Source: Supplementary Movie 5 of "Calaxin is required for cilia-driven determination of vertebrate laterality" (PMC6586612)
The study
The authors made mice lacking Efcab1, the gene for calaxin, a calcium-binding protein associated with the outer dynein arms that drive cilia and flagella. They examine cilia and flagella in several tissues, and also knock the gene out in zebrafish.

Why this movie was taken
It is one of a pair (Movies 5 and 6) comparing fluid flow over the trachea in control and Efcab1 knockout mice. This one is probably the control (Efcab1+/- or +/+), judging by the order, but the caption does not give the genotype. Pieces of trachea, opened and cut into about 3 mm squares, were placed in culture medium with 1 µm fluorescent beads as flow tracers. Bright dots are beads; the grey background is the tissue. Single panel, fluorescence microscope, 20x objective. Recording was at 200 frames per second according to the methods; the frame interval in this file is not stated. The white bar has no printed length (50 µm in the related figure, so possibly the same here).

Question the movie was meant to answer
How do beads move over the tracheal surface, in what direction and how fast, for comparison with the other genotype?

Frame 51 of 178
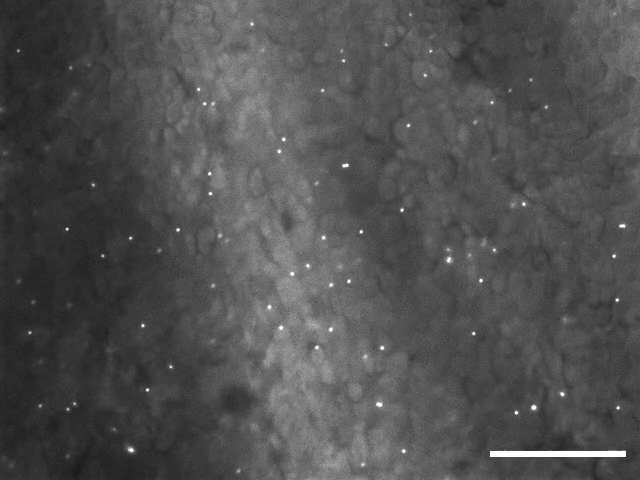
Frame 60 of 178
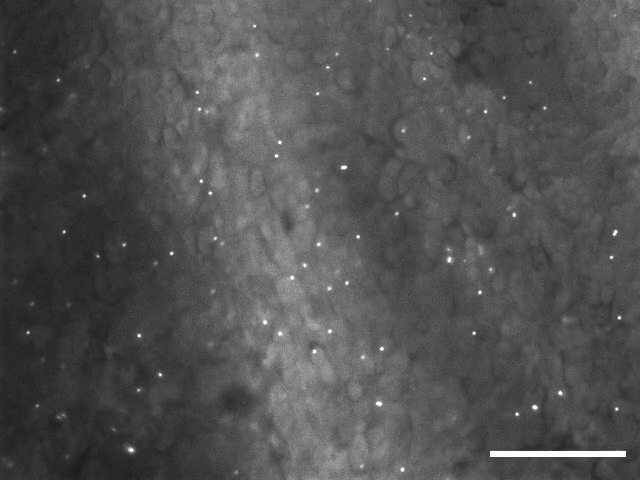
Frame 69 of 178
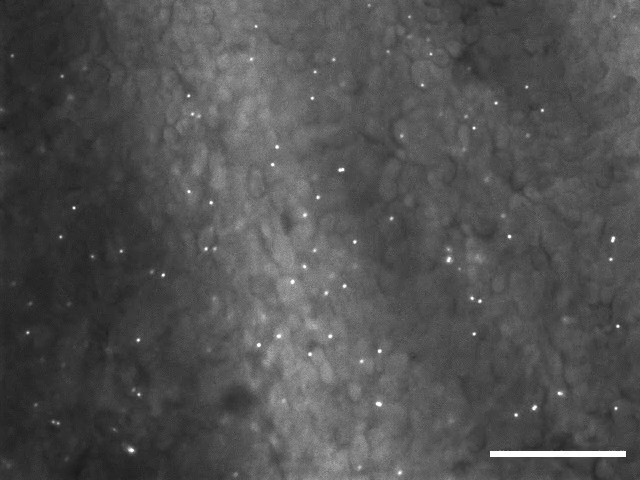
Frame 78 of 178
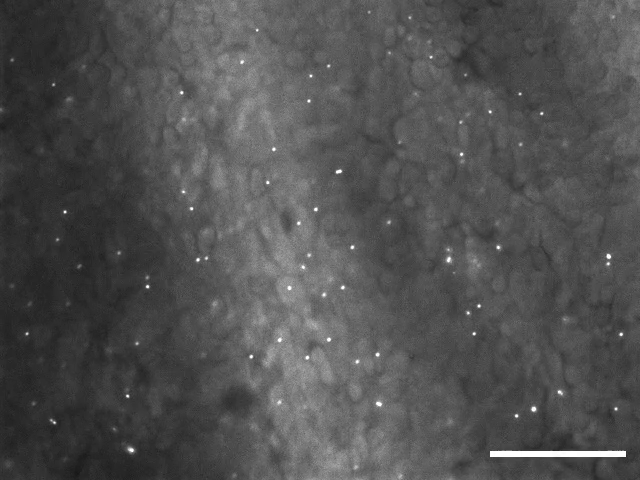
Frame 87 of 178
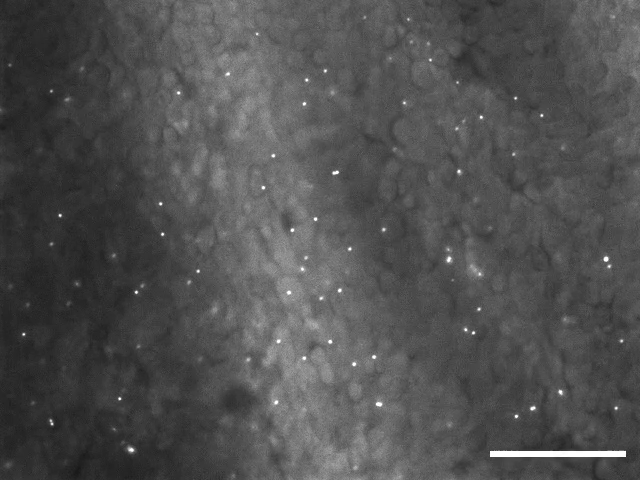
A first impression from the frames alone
Two beads in succession speed up on the same cell-sized stretch: a possible position-fixed pump. Seen: a leading bead creeps at about 0.3 µm/frame (frames 51–69, if the bar is 50 µm), covers about 7 µm at roughly 0.7 µm/frame (69–78), then slows again. The bead following it creeps at a similar rate until about frame 92, crosses nearly the same stretch at about 0.65 µm/frame (92–105), then almost stops. The gap between them stretches from about 3–4 to 12 µm and closes again like an accordion. A third bead passing about 5 µm to the left shows no comparable surge by frame 178. Inference: part of the stop-and-go motion is spatial. One or a few active multiciliated cells may form a narrow fast spot, so a bead's surge could mark where it is as well as the beat phase. Two passages could still match by chance.

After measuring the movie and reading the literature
Beads speed up over same cell-sized tracheal spots
Two beads drifting over one piece of mouse windpipe lining each sped up over the same 7-micrometre stretch about 23 frames apart, and in this one recording 18 of 23 bead pairs sharing a path had positively matching speed profiles, so bead speed there depends partly on place; why is untested.

Airway lining is a mosaic in which only some cells carry beating cilia. The first reader saw two beads each speed up over one short stretch and asked whether a fixed pump lies there. Said first: the cell beneath was never identified, local beat flicker gave no support at this stretch, and the pair taken alone is not significant against its own shuffle (p 0.07-0.13).

The observation itself holds. The leader moves at 0.29 µm/frame, then 0.67 in frames 69-78, then slows to 0.29; the follower at 0.19, then 0.59 in frames 92-105, then 0.20. Their paths lie about 1 µm apart and their speed peaks 1.2 µm apart, some 23 frames apart in time. Both beads that crossed the stretch sped up, 2 of 2; a third, 4.7 µm aside, did not. The gap opens from 3-4 to 12 µm and closes only partly, to 6-7. Compression, brightness and field-wide speed do not explain it.

Such surges are common, though (37% of long tracks), so the whole field is the better test. Of 23 bead pairs sharing a path at different times, 18 have positively correlated speed profiles (mean 0.40, p=0.001), and in 11 of 23 the fastest points lie within 3 µm, against 3.7 expected (p=0.004). Removing the original pair changes nothing. Five pairs go the other way, and neighbouring pairs are not independent. Over all beads the correlation fades beyond about 5 µm. In the probable knockout movie the repeat is weak: 5-6 of 10 pairs positive, mean r about 0.2, one of three settings failing the fastest-point test. Time effects also exist in the field.

So part of the stop-and-go in this recording is tied to place. The cause is inferred. Beat-band flicker is slightly higher where beads run faster (rho 0.18), and Movie 3 shows smooth cells among ciliated-looking patches, but surface height could do the same, as bead speed depends on height (PMC5510807).

The paper draws these very tracks in Fig. 3c, a crop of this recording, with wider dot spacing at the stretch, but does not discuss it. The supplements add nothing on flow.

The nearest opened paper, PMC12779159, takes patchy mouse ciliation as known and simulates uneven flow. What is left is a small measurement in one field; PMC9355487, unopened, may cover it. Verdict: real, modest, a new case of a known kind. Deciding test: more beads over one field, then acetylated-tubulin staining.

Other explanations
1. Chance match of two random surges at this spot (about 35%). For: such surges are common (37% of 81 long tracks), picked by eye, pair p 0.07-0.13. Against: peaks 1.2 µm apart, and place-matching in the other pairs of the same field.
2. Temporal burst (under 10%). Against: A and B surge about 23 frames apart, each creeping while the other surges; field mean ordinary. For: some simultaneous coupling exists elsewhere, and the frame-mean speed varies more than shuffled (sd 0.154 against 0.058), so time effects are real in the field.
3. Height or surface topography bringing each bead nearer the cilia tips (about 35%). Also position-fixed; PMC5510807 shows speed falls with height. Steady brightness is a poor height gauge. Not excluded.
4. Beat phase: steps fluctuate with a peak near 0.15 cycles/frame, about 6-7 frames; surges last 9-13 frames, so one stroke does not account for them, though phase can sharpen them.
5. Compression or tracking artefact (under 5%): no refresh at onset, single beads in crops.

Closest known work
Nearest opened: PMC12779159 (2025 tissue-scale model; passages read). Same: states mouse airway ciliated-cell density about 0.37 with large spatial heterogeneity and simulates particles over 8 µm cilia clusters, giving uneven local flow. Differs: simulation. What is left as new: a measurement on live mouse trachea that successive beads repeat each other's speed-ups at the same place, in one field.
PMC5510807 (micro-beads above human nasal ciliated edges; passages read): speed depends on height above cilia. No repeat-passage comparison; supports the height rival.
PMC8008965 (beads on opened mouse trachea; passages read): same assay, averaged velocity and direction; no speed-by-place analysis in the passages read.
PMC2654158 (particles on submerged mouse trachea; passages read): averaged transport; no cell-scale map in the passages read.
PMC9355487 (Ramirez-San Juan 2020, airway ciliary array heterogeneity): not opened, not in the open collection; known only through PMC12779159. It may already contain what I call new.
PMC3555912 (abstract opening only): mouse tracheal ciliary cells are discretely distributed.

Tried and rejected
Global speed-up in the two windows (rejected). Compression refresh as cause (rejected). Height change seen as brightness (none seen, weak test). Local beat flicker at the stretch (none; masking makes it weak). Spatial correlation beyond about 5.5 µm at least 15 frames apart (none), except an unexplained r=0.10 at 8-11 µm for lags of 15-40 frames (p=0.003). Closest bin alone not significant (p=0.056). Lags 15-40 frames without A-B not significant (p=0.10). A-B pair on its own not significant (p 0.07-0.13). Movie 6 medians near zero and one of three smoothings failing. My first draft leaned on median r in Movie 6 without a null; the null was run here. Beads 18-41 px upstream-left are on other streamlines and test nothing. P values are not corrected for the several bins and lags tried.

